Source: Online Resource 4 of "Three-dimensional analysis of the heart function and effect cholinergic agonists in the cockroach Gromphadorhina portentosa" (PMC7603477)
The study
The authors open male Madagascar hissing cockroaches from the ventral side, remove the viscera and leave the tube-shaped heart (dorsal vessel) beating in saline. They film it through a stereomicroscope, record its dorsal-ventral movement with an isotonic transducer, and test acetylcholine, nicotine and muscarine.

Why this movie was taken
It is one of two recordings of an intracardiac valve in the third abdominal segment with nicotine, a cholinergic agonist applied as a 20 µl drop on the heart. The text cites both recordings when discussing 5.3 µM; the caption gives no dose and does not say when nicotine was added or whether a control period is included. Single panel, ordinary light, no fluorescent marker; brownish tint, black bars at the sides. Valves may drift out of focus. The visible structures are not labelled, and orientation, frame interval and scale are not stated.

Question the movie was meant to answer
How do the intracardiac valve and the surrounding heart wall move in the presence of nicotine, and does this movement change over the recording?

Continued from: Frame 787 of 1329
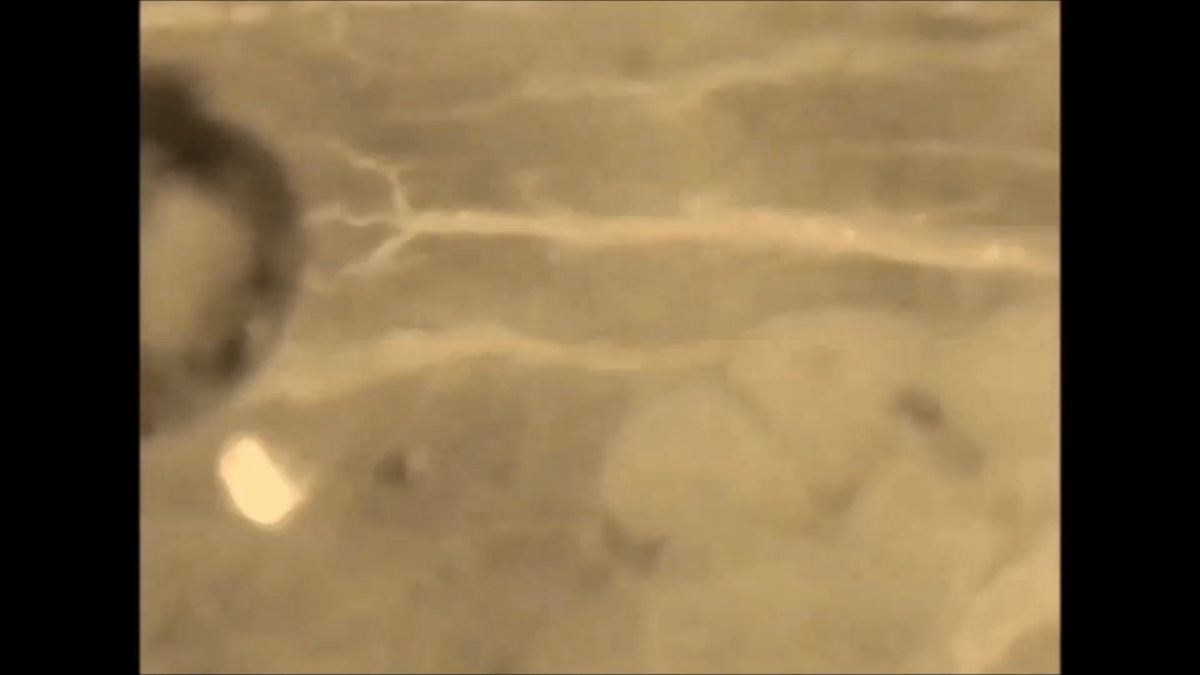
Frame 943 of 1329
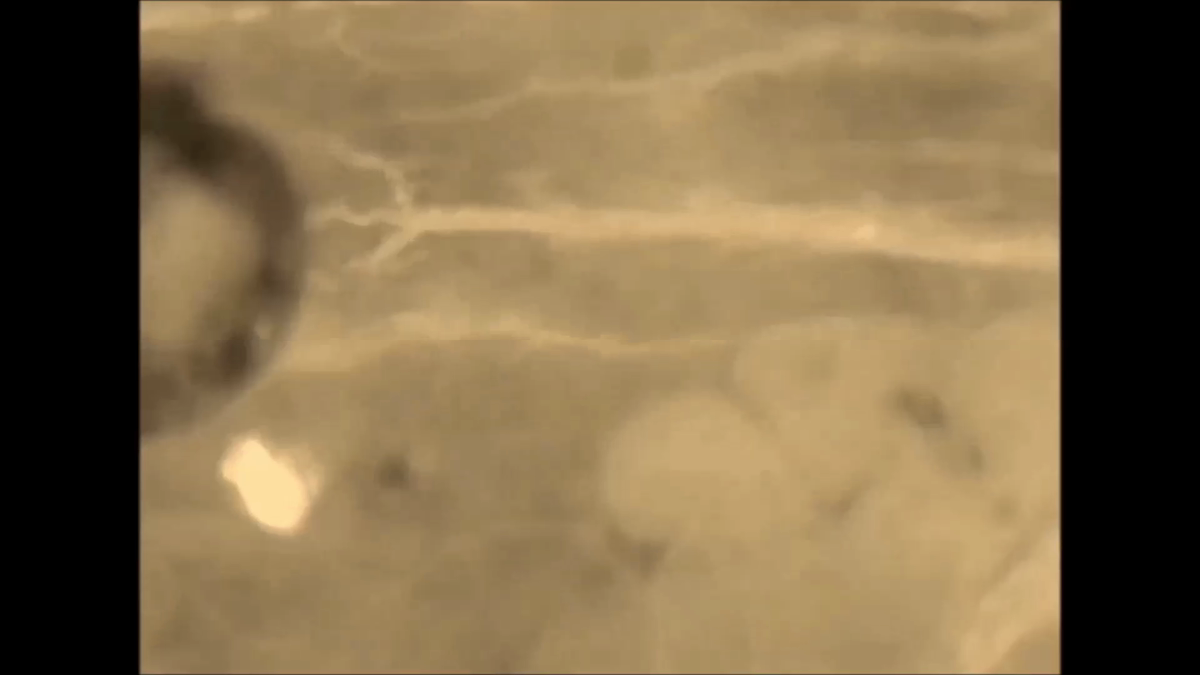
The heart beats on under presumed nicotine, with three further contractions. The valve-region pocket forms, fades and reforms, ending faint. The beats recur about every 55-56 frames, as in the control, so the pacemaker driving the muscle shows no speeding or slowing here, provided both sections play at the same speed.

Each time the pocket fades, the pale strand beside the fat body moves toward the tracheal trunk; when the pocket returns, the strand moves away and the side branch at the tracheal fork looks longer. If the strand marks the heart's edge, the faint phase is the narrow, systolic one and the distinct pocket belongs to the wide, filling phase. The fat body also shifts lengthwise with each beat, so the tug on the attachments persists.

Wall and valve region therefore still appear coupled. Whether the leaflets seal remains unresolved, and the strand's excursion is undiminished from beat to beat.

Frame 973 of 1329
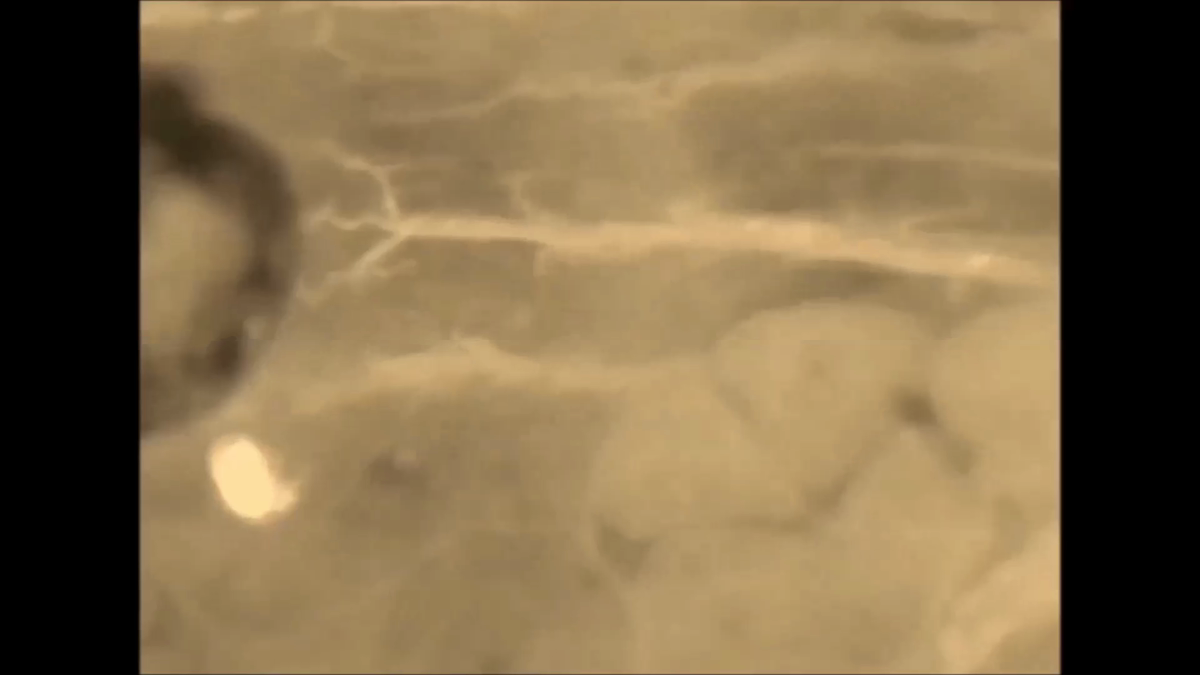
The heart passes from its narrow phase to its wide one in a single movement, probably the end of systole and the onset of filling. The strand taken as the heart's edge starts away from the tracheal trunk almost at once, makes most of its travel in about 15 frames, and then stays nearly still in its new position while the side branch at the fork lengthens. This return is slower than the contraction before it, as expected if the muscle relaxes and the elastic suspension, perhaps with the alary muscles, pulls the tube open.

The valve-region shadows on both sides of the trunk, and the pale band between them, emerge late in this widening, which supports pairing a distinct pocket with filling. However, the seams between fat-body lobes sharpen too, so dorsal-ventral movement into focus contributes, and valve opening can't be read from contrast alone.

Under presumed nicotine, the wall still re-expands smoothly. The tracheal fork's lengthwise return takes about as long as in the control beats, so there is no clear sign that nicotine delays relaxation.

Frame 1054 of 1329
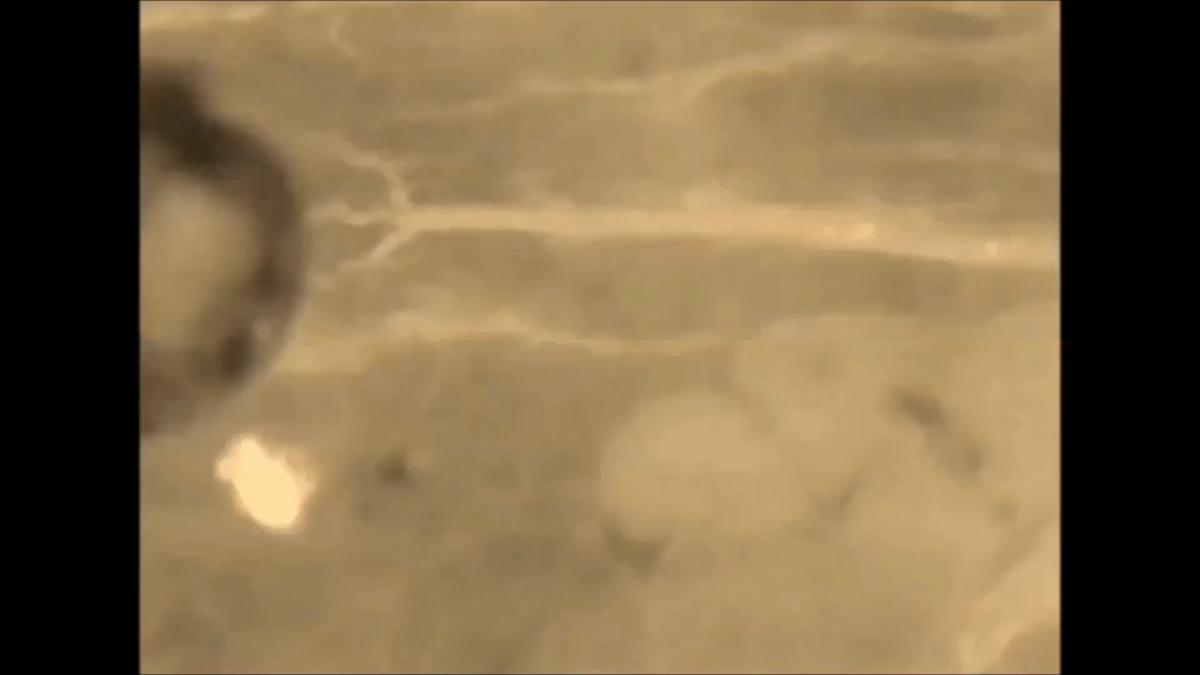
The heart completes one full contraction-relaxation cycle and contracts again, ending narrow, so it still beats rhythmically under presumed nicotine. The strand along its edge draws toward the tracheal trunk, swings back to nearly its starting position, then draws in again, while the side branch at the fork shortens, lengthens and shortens with it. This is a single beat of about 55 frames, the same as in the control, although the frame interval is unknown and gives no rate in seconds.

Trunk and strand also move sideways together, so the whole tube shifts on its attachments and only part of the strand's travel is true narrowing. As the valve-region shadows fade, the fat-body seams blur but the strand becomes thin and crisp. The tissue is probably tilting or moving dorsal-ventrally, which leaves leaflet closure unproven.

The intervening wide phase was complete, with the edge as far out as on earlier beats, so nicotine has not locked the muscle in contraction.

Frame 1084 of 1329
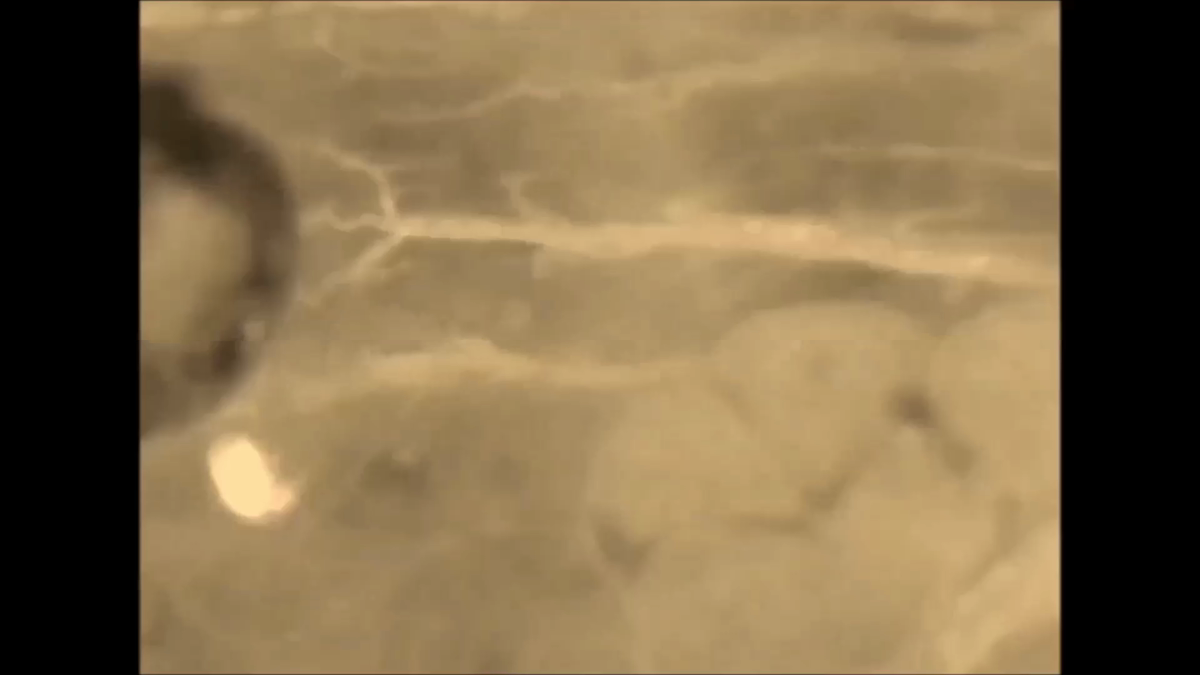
The heart relaxes from its narrow phase into filling again, under presumed nicotine. The strand along its edge starts away from the tracheal trunk almost at once, covers most of its travel within about 15 frames, then creeps on more slowly, while the side branch at the fork lengthens. The trunk moves the same way but less far, so true widening is added to a shift of the whole tube. Elastic recoil, perhaps helped by alary-muscle tension, probably pulls the wall open.

The valve-region shadows on both sides of the trunk appear partway through and keep darkening after the edge has slowed. Valve folds might still be spreading as the chamber fills, but fine tracheal twigs and fat-body seams sharpen too, so the wall may simply still be rising into focus.

This relaxation comes two beats of about 55 frames after the one followed closely earlier, so the rhythm is steady. Its overall course takes about as long as the earlier one, so there is no progressive slowing of relaxation.

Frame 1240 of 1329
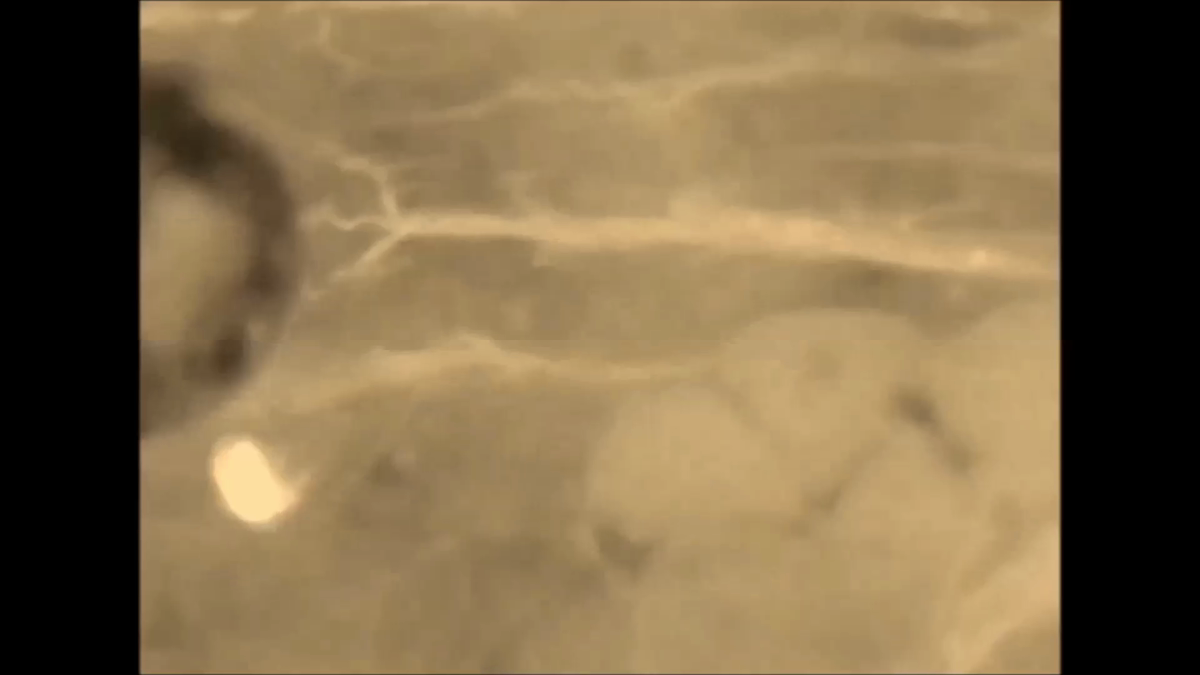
The heart completes about three more contraction-relaxation cycles under presumed nicotine and is now nearly wide, close to full filling. The strand along its edge alternately draws toward the tracheal trunk and swings away, with beats 55-58 frames apart. That matches the control on average, so the pacemaker activity driving the muscle stays regular here.

The valve-region shadows still strengthen with each widening and fade with each narrowing, so wall and valve region remain coupled; leaflet closure is still unresolved. The shadows are weaker now because they deepen late in the widening, which is just finishing.

Each contraction brings the strand to the same distance from the trunk, and each relaxation returns it to about the same wide position, so contraction is not weakening and nicotine has produced neither arrest nor failure to relax. One slow change is visible: the tracheal fork and fat body have slid gradually along the heart's axis since filming resumed, by most of one beat's own shift, with no such slide in the control. Settling tissue or a slow change in the tension of the suspension could cause it.

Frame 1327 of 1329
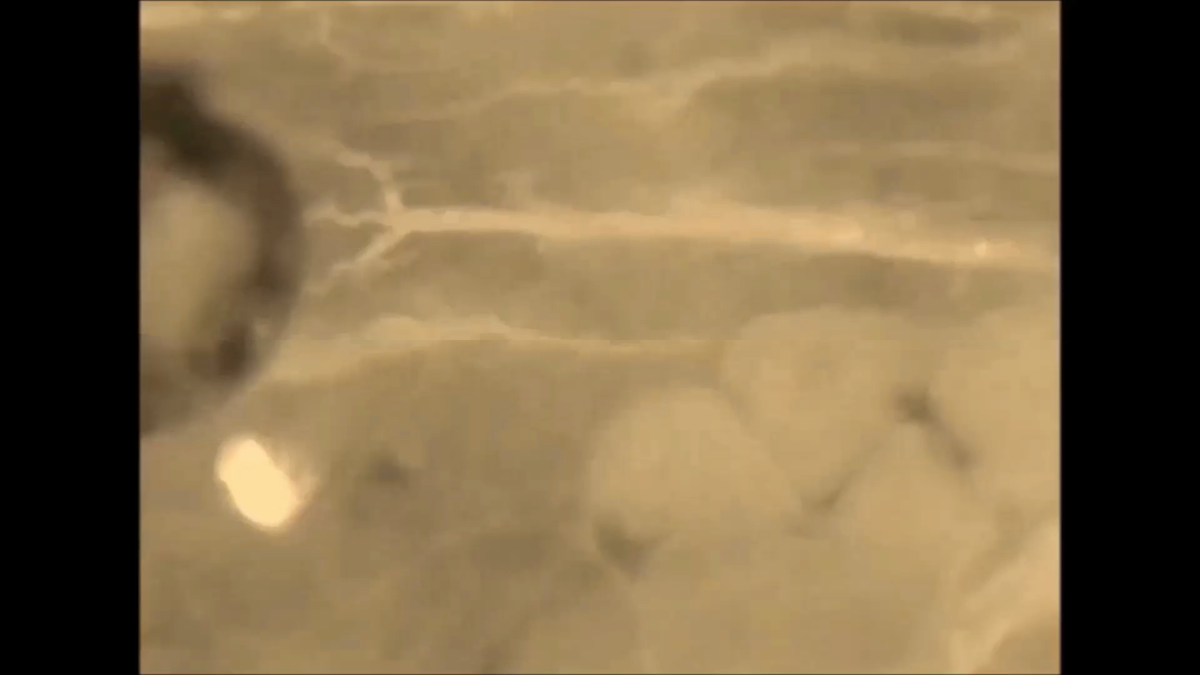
The heart completes another cycle under presumed nicotine and has contracted again as the recording ends. The strand along its edge reaches its wide position, draws toward the tracheal trunk, returns and draws in again, each narrowing taking about 15 frames and each re-expansion longer. The valve-region shadows go on deepening after the edge has nearly finished widening, as in the relaxations followed earlier, so late filling or a continuing rise into focus remains possible.

Both wide phases restore strong shadows and a long side branch at the fork, and both narrow phases bring the edge equally close to the trunk. The last beat lasts about 58 frames, within the spread of single beats since filming resumed, so it is no sign of slowing; the average for the section, about 56 frames, is that of the control.

To the end, wall and valve region stay coupled and nicotine causes no arrest and no lasting change in pace. The gradual lengthwise slide of the fork and fat body continues, reaching about one beat's own shift. Valve closure is never resolved.

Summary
The cockroach heart is a muscular tube that, in insects generally, fills through ostia as it relaxes and pushes blood mainly headward as it contracts, with valves limiting backflow. Alary muscles and elastic strands suspend it and probably help it reopen, and the pale tracheae probably supply its oxygen.

The recording opens with a "Control" title, so frames 91-538 are the untreated heart. It beat regularly, once per 55.5 frames on average, and the likely valve region formed a dark pocket that faded with each stroke.

A "Nicotine effects" title hides the heart from about frame 541 to 628. From 631 to 1327 it beat once per 56 frames on average, with paired valve-region shadows emerging late in each widening (973, 1084) and fading as the presumed edge drew toward the tracheal trunk. It always re-expanded, neither arresting nor locking in contraction, and was narrow again at 1327.

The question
Wall and valve region move as a coupled unit in both sections. The pace does not change measurably, assuming both sections play at the same speed. Under nicotine the edge's excursion is constant from beat to beat. The one progressive change is a slow lengthwise slide of the tracheal fork and fat body, about one beat's own shift by the end and absent in the control.

The form of the movement does differ between sections. In the control the tracheae spread about 13% near the fork as the pocket faded and the fat-body strand barely moved; under nicotine that strand draws about 17% closer to the trunk and the far-side trachea hardly moves. That trachea also lies roughly 25-30% closer to the trunk than in the control. One-sided constriction is possible, but a roll of the preparation between sections could explain all of this. It also leaves systole uncertain: the quicker stroke into the faint phase, and the narrowing under nicotine, favour contraction there, while the control spacing does not.

The companion nicotine recording (Online Resource 3) behaves differently: strong disturbance soon after its title, then beats shortening from about 26 to 20 frames with weaker movement. A comparable early response here could lie behind the cut. Leaflet edges are never resolved, focus shifts with each beat, and dose and timing are not shown.

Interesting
The valve region lags the wall. In both sections the pocket darkens only after most of the wall's return, and under nicotine it also fades several frames after narrowing starts. The lag is fairly certain, its cause is not: valve folds may move separately, or tissue depth may be out of step with width. In fly larvae, valve cells seal the lumen in diastole and open in systole (PMC11925464), so a pocket that becomes distinct late in filling might be a closing valve. Optical coherence tomography or fast focal stacks, with tracer particles in the blood, would test this.

The fat body and tracheal fork shift lengthwise with every beat. Contraction probably tugs the heart's suspension, perhaps storing elastic energy for refilling; in blowflies, systole is reported to stretch the elastic fibres of the alary muscles more than the muscle fibres (PMC10822924). The shift is certain, its role speculative. Cutting alary muscles or strands one segment at a time while measuring refilling would test it.

Fine tracheae looked kinked at 538 but smoother in the opposite control phase. Slack may let them supply oxygen without restraining the wall. Confidence is low, because sharper focus could exaggerate kinks. Three-dimensional tracing of tracheal length through a beat would distinguish slack from stretch.

